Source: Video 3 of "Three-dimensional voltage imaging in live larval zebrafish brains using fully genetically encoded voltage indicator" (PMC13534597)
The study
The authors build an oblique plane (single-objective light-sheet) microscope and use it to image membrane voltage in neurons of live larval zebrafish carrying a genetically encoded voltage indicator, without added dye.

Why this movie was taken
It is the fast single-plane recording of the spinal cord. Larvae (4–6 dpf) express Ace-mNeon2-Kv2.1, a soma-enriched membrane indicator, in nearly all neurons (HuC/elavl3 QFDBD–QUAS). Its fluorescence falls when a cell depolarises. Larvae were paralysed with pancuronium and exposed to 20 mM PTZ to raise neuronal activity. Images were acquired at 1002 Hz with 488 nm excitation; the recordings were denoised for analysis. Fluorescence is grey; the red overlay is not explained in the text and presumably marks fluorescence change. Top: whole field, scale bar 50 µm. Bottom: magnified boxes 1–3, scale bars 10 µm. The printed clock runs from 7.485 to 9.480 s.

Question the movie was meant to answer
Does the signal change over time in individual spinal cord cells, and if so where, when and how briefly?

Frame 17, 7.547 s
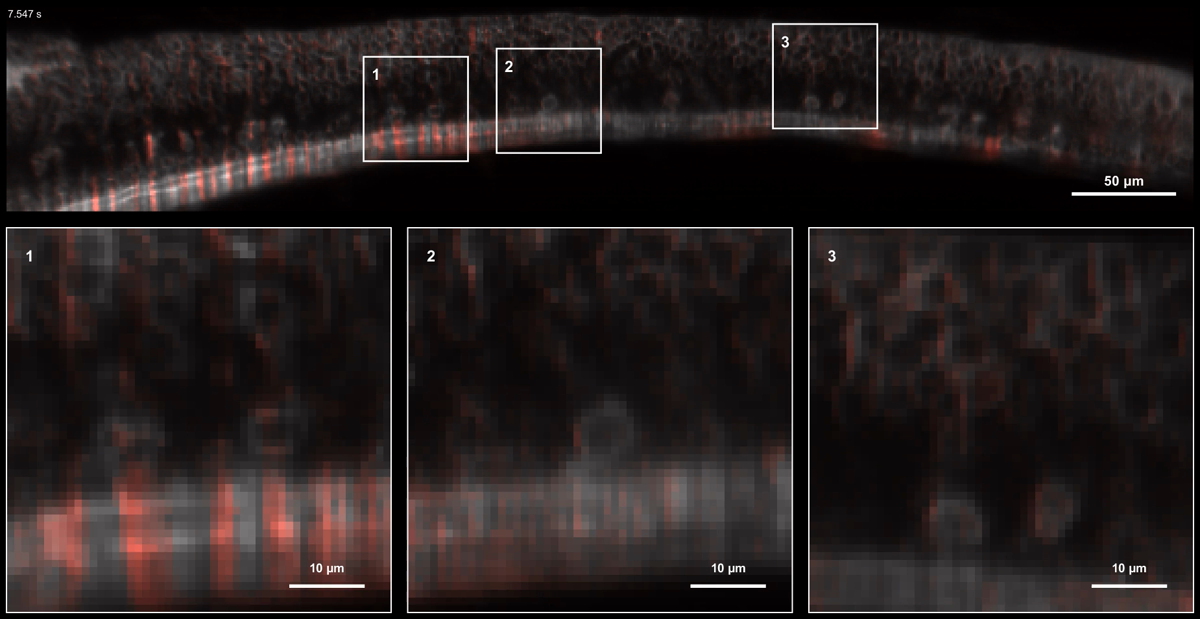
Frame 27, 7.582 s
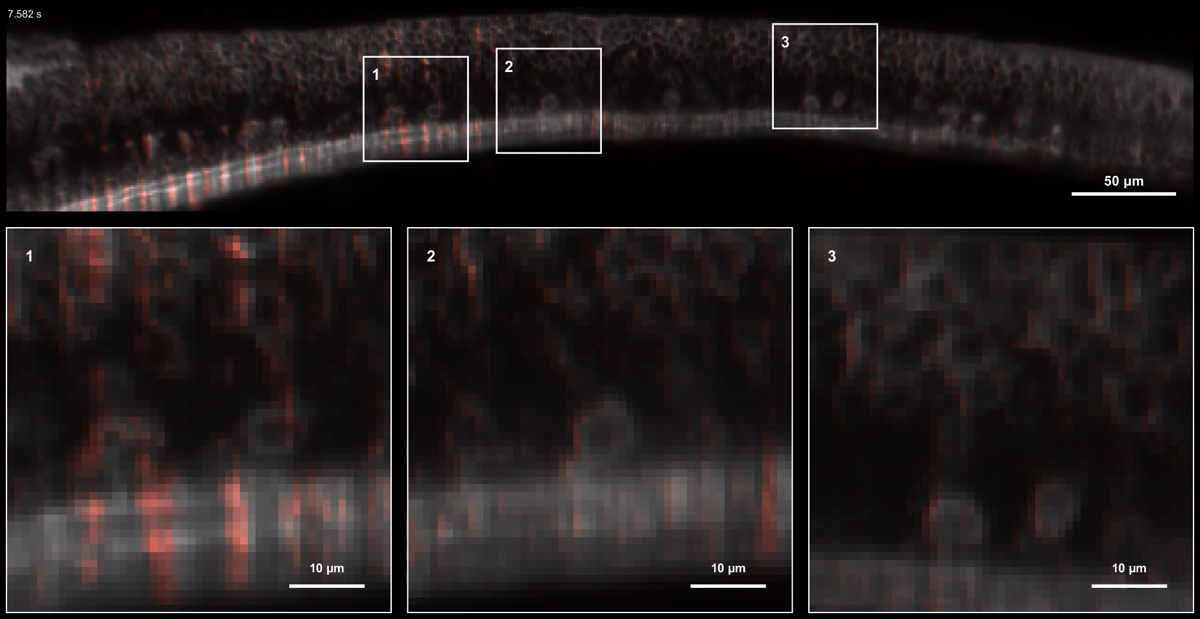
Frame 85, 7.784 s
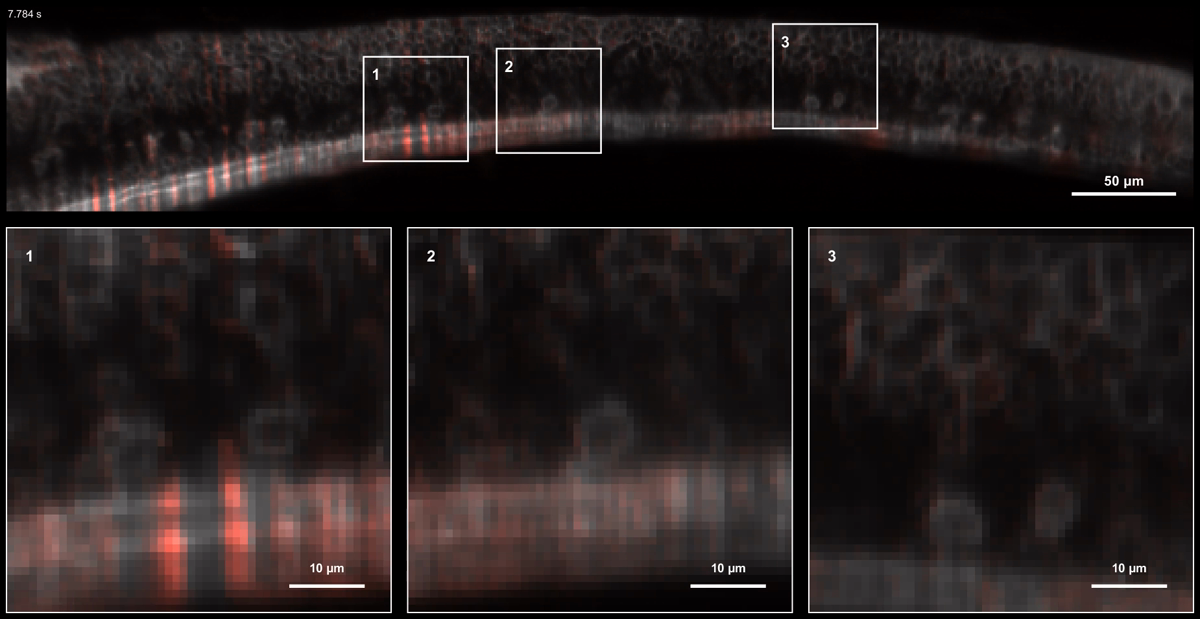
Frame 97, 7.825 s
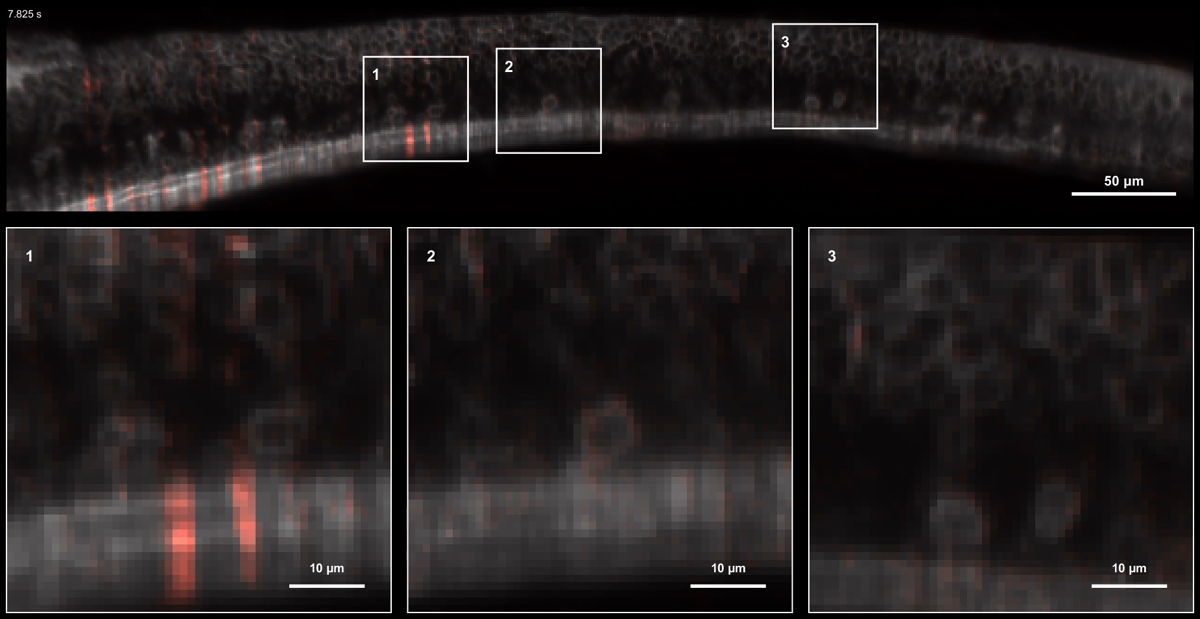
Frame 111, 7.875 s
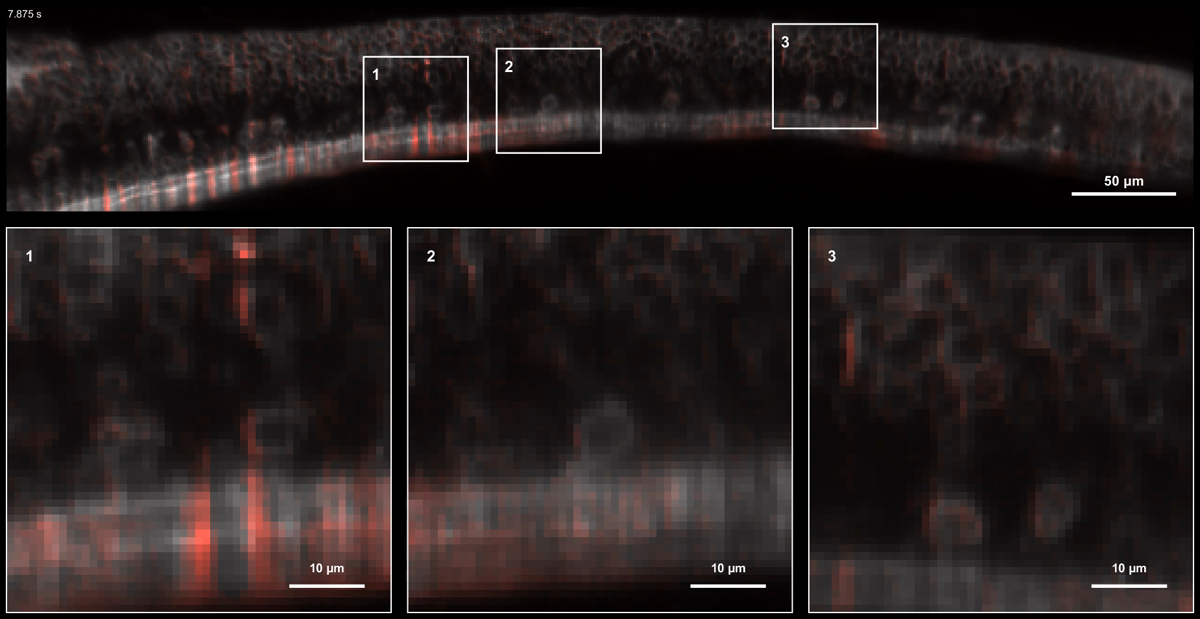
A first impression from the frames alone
The two most active neurons look phase-locked: box 2 follows every box 3 spike at about 111 ms, and their intervals co-vary. My summary put the box 3 to box 2 lag down to chance, but the event times argue against that. Box 3 events at 7.700, 7.886, 8.187, 8.414, 8.627, 8.918 and 9.227 s are each followed by one at 7.810, 8.027, 8.301, 8.535, 8.732, 9.007 and 9.325 s. The lags are 110, 141, 114, 121, 105, 89 and 98 ms (mean 111, SD about 17 ms). The eighth box 3 event comes too near the end to test. The reverse lags, box 2 to the next box 3 event, scatter from 76 to 220 ms. Leaving out the extra 7.850 s event, successive matched intervals lengthen and shorten together (box 3: 186, 301, 227, 213, 291, 309 ms; box 2: 217, 274, 234, 197, 275, 318 ms; r about 0.91, n=6). Two independent, irregular ~4 Hz cells should drift in phase. A shared slow drive reaching the cells at different delays, or a slow polysynaptic chain, would fit. A 110 ms delay is far too long for direct axonal conduction over this distance, and fictive swimming in larvae is much faster than 4 Hz. The pattern was found after the fact in one 2 s clip, and the 9.325 s event is less certain.

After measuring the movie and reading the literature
Two spinal neurons only briefly seemed phase-locked
For under two seconds one spinal neuron in a zebrafish larva fired a fairly steady tenth of a second after another, but the paper's own 16-second traces of the same two cells show the delay wandering freely, as expected for cells that pace themselves independently.

Two limits first. Main Fig. 2 could not be opened, and the data are one pair of cells in one fish, so nothing here speaks about other pairs, other fish or PTZ-free cord.

The movie shows two ventral spinal neurons, about 130 µm apart, each firing about four times a second. The first reader saw the box 2 cell fire about 111 ms after each event of the left box 3 cell and proposed a shared slow drive or a polysynaptic chain.

The observation is right. Soma traces from every frame give nine box 2 and eight box 3 events well above noise. All seven testable lags lie at 85-141 ms (SD 18 ms), and matched intervals correlate at 0.92. Most clip-only tests give p of 0.01 or less; rotation gives 0.06.

The clip is a cut from a longer recording, and Supplementary Fig. 11b prints both cells for about 16 s as ROIs 177 and 178. I read 65 and 64 spikes from enlarged crops. All 17 movie events fit one linear time axis within 6 ms, and the trace start falls at 0.02 s, which confirms the match.

Over that record the lock is absent. The lag is 53 ms just before the run and 217 ms just after. Only 7 of 56 lags outside it fall at 80-145 ms; the range is 2-302 ms. Phase concentration is 0.06, against 0.61 for a simulated full lock; locking of half the cycles would be detected 87% of the time, and the pair count excludes even 20%. Slow firing rates do not co-vary detectably. The interval correlation comes from matching each event to the next spike of the other cell: r is 0.62, the same as for independent surrogates.

Some measurements go the other way. The seven-spike run is the tightest in 16 s, with p 0.017-0.025 by shuffling and 0.019-0.023 by time shift, though this ignores the choice of pair and statistic. The 80-145 ms pairs outside the clip are fewer than chance (p 0.012), opposite to the claim and post hoc.

Sustained locking is therefore excluded for this pair. That the seven cycles arose by chance is inferred: equal mean intervals (244 and 252 ms) let phase drift slowly, but one short coupling episode cannot be ruled out. The source analyses no pairwise timing in what I could read, and the movie opened as a control is a plane stack. Nothing biological is left as new.

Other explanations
1. A single short coupling episode or shared drive lasting about 1.6 s: about 5%. For: best-run p 0.017-0.025. Against: lags of 53 ms just before and 217 ms just after; no second comparable run (next windows, which may overlap it, SD 29 and 37 ms); p not corrected for the choice of pair. Untestable here without a longer recording.
2. Steady polysynaptic chain or persistent shared drive at a fixed delay (the finding's reading): under 1%. Against: 7 of 56 lags in range outside the clip, positive control and partial-locking control. The phase test alone has only 21% power at 20% locking; the pair count excludes that level.
3. Imaging artefact creating the events (stripe, motion, flicker): under 1%. Against: events confined to each soma at 5.8-24 robust SD; Neuron 1 spikes are also in the undenoised trace (Supplementary Fig. 4c). A field-wide artefact would give zero lag.
4. Wrong traces matched to the two cells: under 1%. Against: 17 of 17 events within 6 ms, including a 39 ms doublet, and time zero at the trace start.

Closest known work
Nearest opened: PMC13016137 (passages read), a review of zebrafish voltage imaging. It describes Böhm et al.: some spinal glutamatergic neurons oscillate at constant phase to fictive swimming, others spike without oscillating. Same: voltage imaging of spinal neurons and phase relations. Differs: phase to motor output, not cell to cell at about 4 Hz under PTZ. 
PMC13534597 (source, opened): same two cells plotted for 16 s; the plot contradicts locking. 
PMC4605746 (passages read): spike synchrony must be compared with the number predicted by chance from each cell's own firing; same principle, 5 ms synchrony in hippocampus and cortex. 
PMC10557552 (abstract only): autocorrelation can produce spurious cross-correlation; general statistics. 
Left as new: nothing biological; only the check that this apparent lock fails in the paper's longer traces.

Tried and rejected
Clip-only tests (gamma renewal, interval shuffle, rotation) gave p 0.001-0.06 and would have favoured the finding; the longer traces of the same cells overruled them. Interval r 0.62 over the record looked supportive until surrogates gave the same mean. The shortage of 80-145 ms pairs outside the clip (7 against 8-21; p 0.012) was not claimed as avoidance: one post-hoc window. In the 50 ms correlogram one bin touches the upper surrogate limit (-500 ms, 17) and one the lower (+100 ms, 6); with 20 bins neither is claimed. Spike positions were read by eye (residuals up to 6 ms), so few-millisecond relations cannot be judged. Other fish and no-PTZ recordings: not available.

